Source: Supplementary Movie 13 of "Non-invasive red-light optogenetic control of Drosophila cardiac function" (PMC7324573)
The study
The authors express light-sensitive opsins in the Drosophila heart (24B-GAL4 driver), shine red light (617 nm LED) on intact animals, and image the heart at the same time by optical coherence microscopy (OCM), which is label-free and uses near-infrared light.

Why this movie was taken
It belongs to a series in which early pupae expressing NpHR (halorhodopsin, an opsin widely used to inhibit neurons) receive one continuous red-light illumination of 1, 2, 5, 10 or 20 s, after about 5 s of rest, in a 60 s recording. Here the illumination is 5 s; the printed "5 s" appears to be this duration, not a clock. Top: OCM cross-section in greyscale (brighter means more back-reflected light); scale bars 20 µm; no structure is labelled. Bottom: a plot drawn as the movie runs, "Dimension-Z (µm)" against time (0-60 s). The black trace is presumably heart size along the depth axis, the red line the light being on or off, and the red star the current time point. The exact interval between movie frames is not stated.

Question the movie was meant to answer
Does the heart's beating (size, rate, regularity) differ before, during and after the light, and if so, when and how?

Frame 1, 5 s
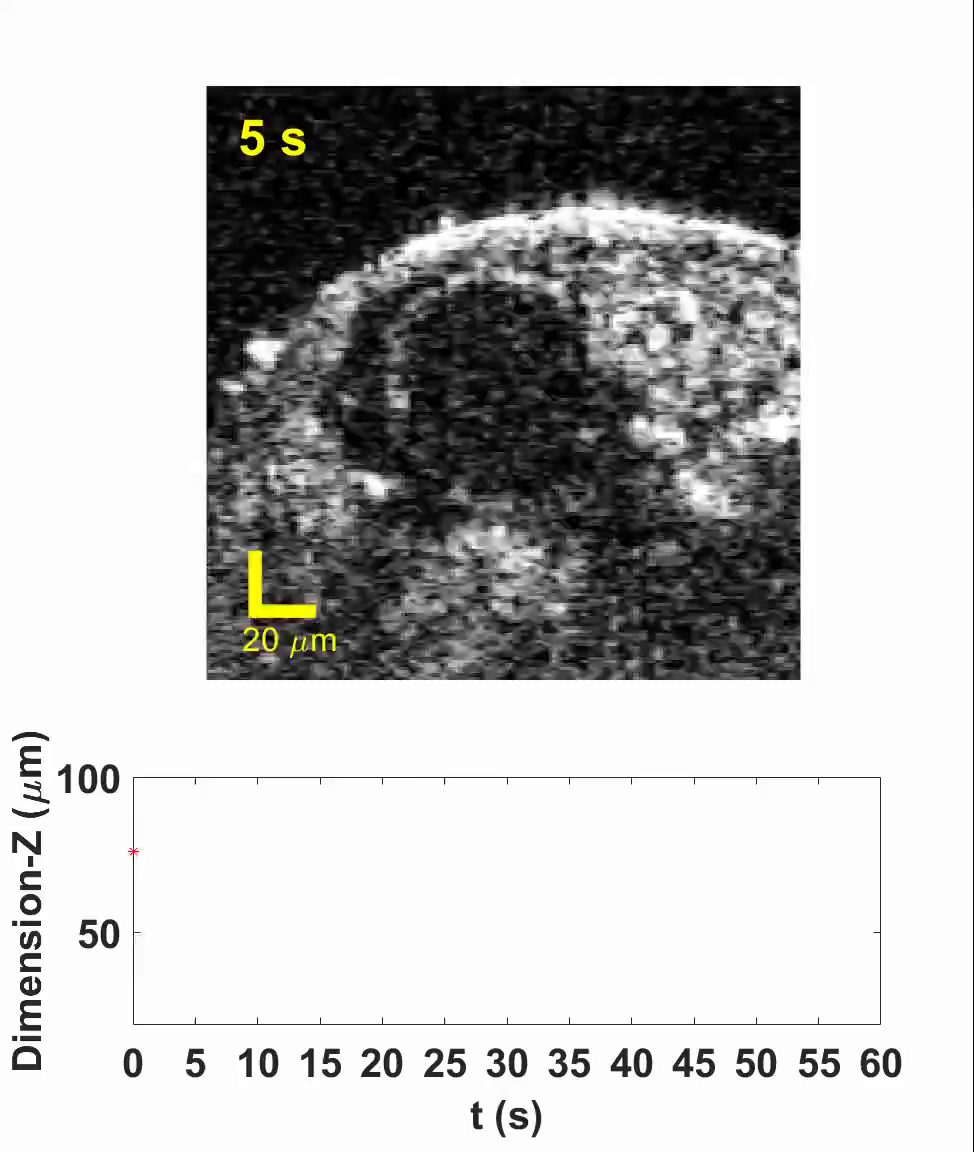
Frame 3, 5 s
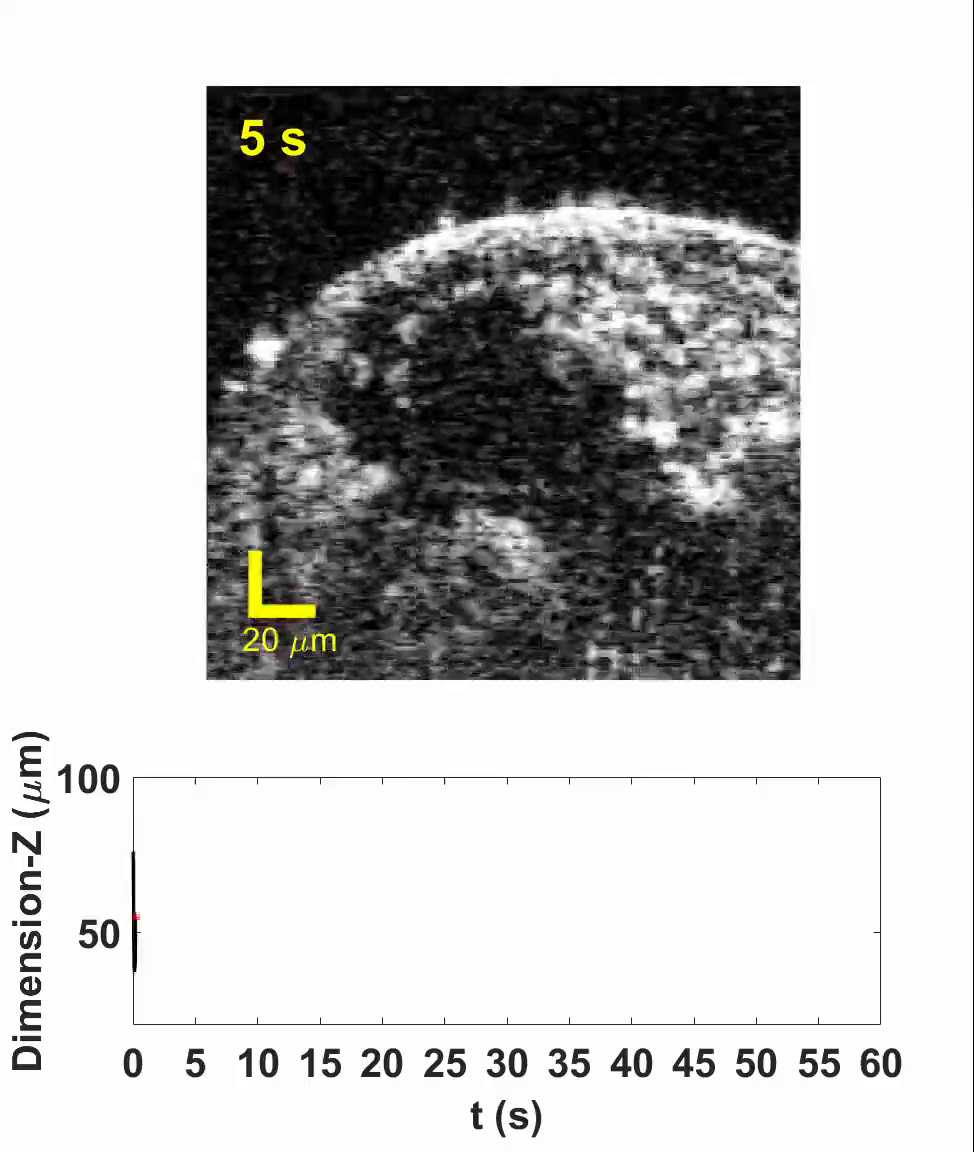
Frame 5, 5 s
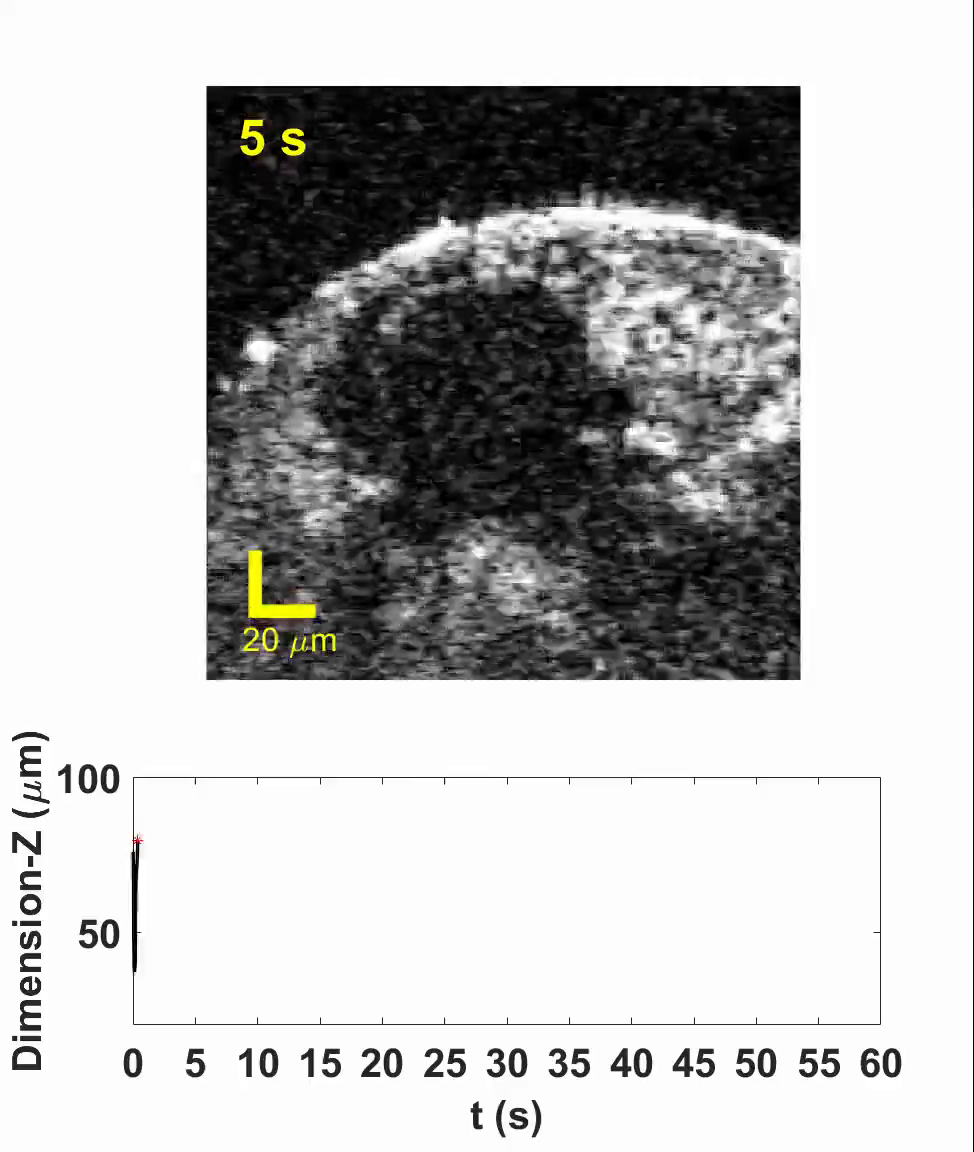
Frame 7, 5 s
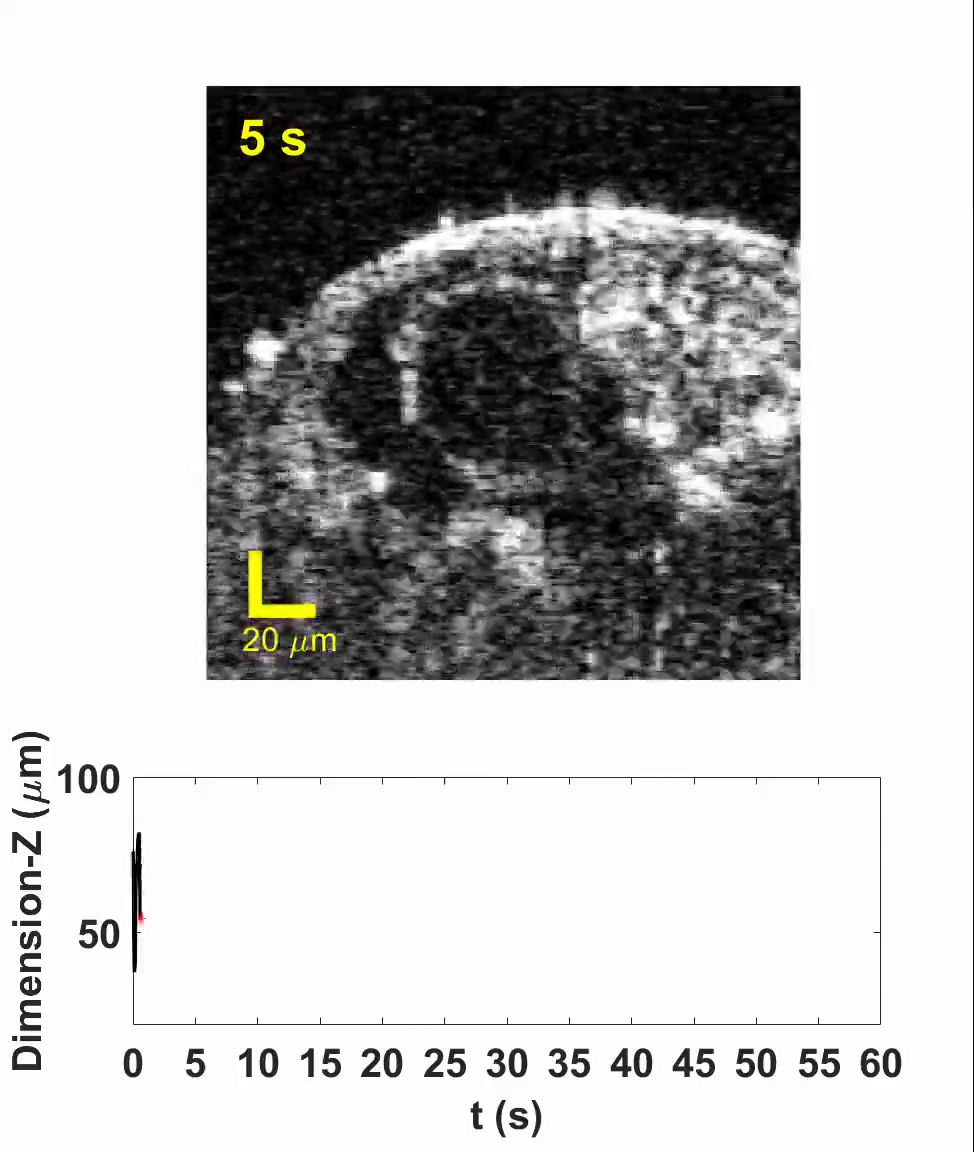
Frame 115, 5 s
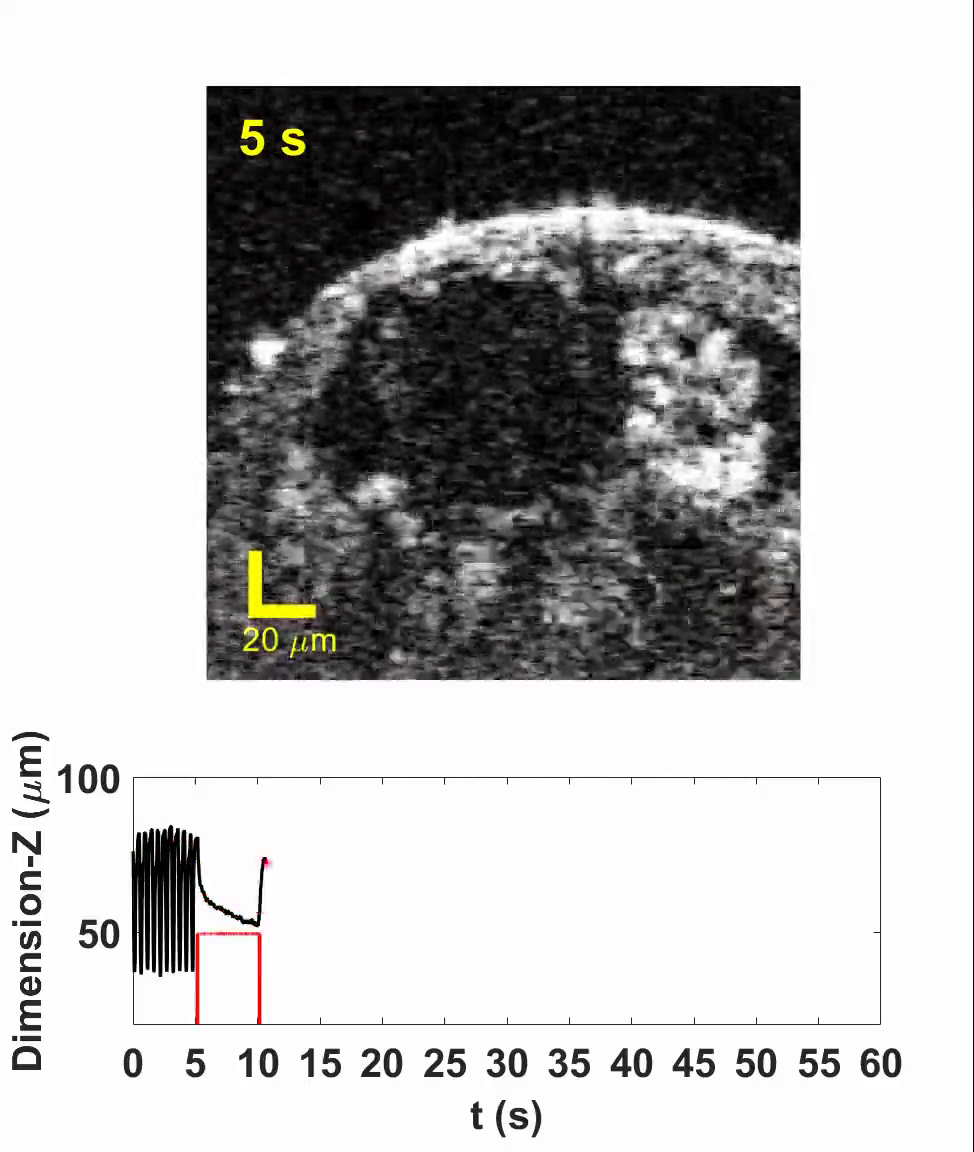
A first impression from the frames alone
Silenced heart flattens instead of holding its diastolic shape. Seen: beating stops at light-on near full diastole. Depth then falls from about 80 to about 65 µm within roughly a second, and by 10 s it reaches about 53 µm. The ventral wall rises, the lumen stays about as wide as in diastole, and the wall stays thin, without the thick systolic ring (compare frames 72-108 with 270, 539 and 593). A simple 'inhibition gives relaxed diastole' account predicts that the heart stays at about 80 µm. Inference: the passive rest shape may be flatter than diastole, so the tall diastolic oval may need tension from alary or other suspending muscles that 24B-GAL4 could also silence. Alternatives are residual cardiomyocyte tone, a fall in body pressure, or hemolymph leaving this segment.

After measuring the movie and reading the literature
Light-stopped fly hearts settle below full opening
In all six arrest movies checked (about four animals), a fly heart stopped by light did not stay fully open but settled at a thin-walled depth between its filled and squeezed states; why it does so is untested.

No available movie separates silencing of the heart from silencing of the muscles around it, and no opsin-free movie exists, so the cause below is untested. What is seen is firm: in 6 of 6 arrest movies, from about four animals, the stopped heart settles below its diastolic depth, 30-62% of the way from systole to diastole. 

In Movie 13 the early pupal heart stops at light-on and its depth drops from 83 µm to 63 µm within 0.4 s, then creeps to about 53 µm. The ventral wall rises as a thin line and independent contours give the same depths. Upper-row width is kept, 197 against 207 pixels, as the first reader said; lower down the lumen narrows, and my first estimate of area loss was inflated by pericardial space. 

Two results favour a passive resting shape over a held contraction. In Movie 15, the same section, light caught the heart in systole and it opened to about 48 µm, ending close to Movies 13 and 14; this is one movie of six. In Movie 6, another early pupa, depth falls while width rises at nearly constant area; this too is one movie. 

Several measurements cut the other way. In Movies 6 and 7 the arrested depth equals the average depth while beating. In Movies 14 and 15 the contour shape does not flatten, though those diastolic contours are unreliable. Fig. 1d shows an arrest about 0.8 of the way open that creeps upward. In Fig. 4b the wild-type late pupa, without opsin, beats irregularly and its wall lies further in during light than in pauses before and after, so the late-pupal case is weak. 

Tissue around the heart shifts as well: a dark gap opens beside it in 3 of 3 movies of one section and closes afterwards, and tissue rises under the larval heart. The driver reaches body-wall muscle in larvae (PMC6789470), so I infer that relaxing body wall and moving fluid, plus lost filling, are likelier than alary silencing. Slip of another heart level into view is not excluded. 

The paper calls the state relaxed and analyses rate, yet Figs 1d, 4b, 4d and 5a plot the wall below diastole. Lumen collapse after alary loss is known (PMC10822924). What remains is a reversible case within seconds. Driving NpHR separately in cardiomyocytes and in body-wall or alary muscle would decide the cause.

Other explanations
1) Held partial contraction, about 12%. For: contour area falls in M13-15 and the larva (5664 to 4405 µm2), though those contours are flawed. Against: thin wall by eye, M15 opens from systole, M6 widens at constant area. 
2) Alary/suspensory muscle silenced (first reader), about 15%. For: alary loss in larvae, or Pericardin depletion, collapses the lumen (PMC10822924). Against or untested: 24B expression in alary muscle not found in my search; alary muscles may be elastic; M6 and the larva widen, so lateral pull is not simply lost. 
3) Body-wall relaxation, pressure fall, hemolymph shift, about 40%. For: eNpHR under 24B hyperpolarizes larval body-wall muscle (PMC6789470); organs shift. Against: no pressure data; dark gaps not identified as hemolymph; body-wall effect in pupae untested. 
4) Loss of pumping/filling only, about 30%. For: arrested depth equals the pre-light mean in M6 and M7. Against: M13, M14, M15 and M5 settle below their means; large larval tissue shift. 
5) Slip of another heart level into the plane: not excluded; cuticle is still but inner organs move. Continuous deformation in M5 and M6 argues against it as sole cause. 
6) Light response without opsin: larva and early-pupa WT keep beating unchanged (Fig. 4b); the late-pupa WT is irregular with inward wall positions during light, so this is open for late pupae. 
7) Tracing artefact: excluded, raw walls match the plot.

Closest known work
PMC7324573 (source, opened): same data; plots the intermediate wall but calls it relaxed. 
PMC10822924 (review, passages opened), the nearest idea: severing or losing alary muscles, or depleting Pericardin, collapses the lumen. Same: diastolic opening needs outside support. Differs: surgical or chronic, not reversible in seconds. 
PMC6789470 (passages opened), the nearest experiment: 24B-Gal4 with eNpHR stops larval hearts and hyperpolarizes body-wall muscle. Differs: rate and voltage, no arrested size in the passages read. 
PMC4068974, PMC5936059, PMC10710430: abstracts only. 
Left as new: a measured, reversible arrested depth below diastole in about 4 animals, in one section reached from both sides. The mechanism is not new knowledge because it is untested.

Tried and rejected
Tracing or scaling artefact (raw walls match the plot); cuticle drift (1-2 px); the '45% area loss' from my first contours (they include pericardial space in diastole); aliased systolic medians (replaced by trace envelopes); plot-star values on the light line; failed contours (M14 systole, larval sides). My earlier view that WT controls say nothing about resting position is withdrawn: the late-pupa WT does, and partly counts against the claim.

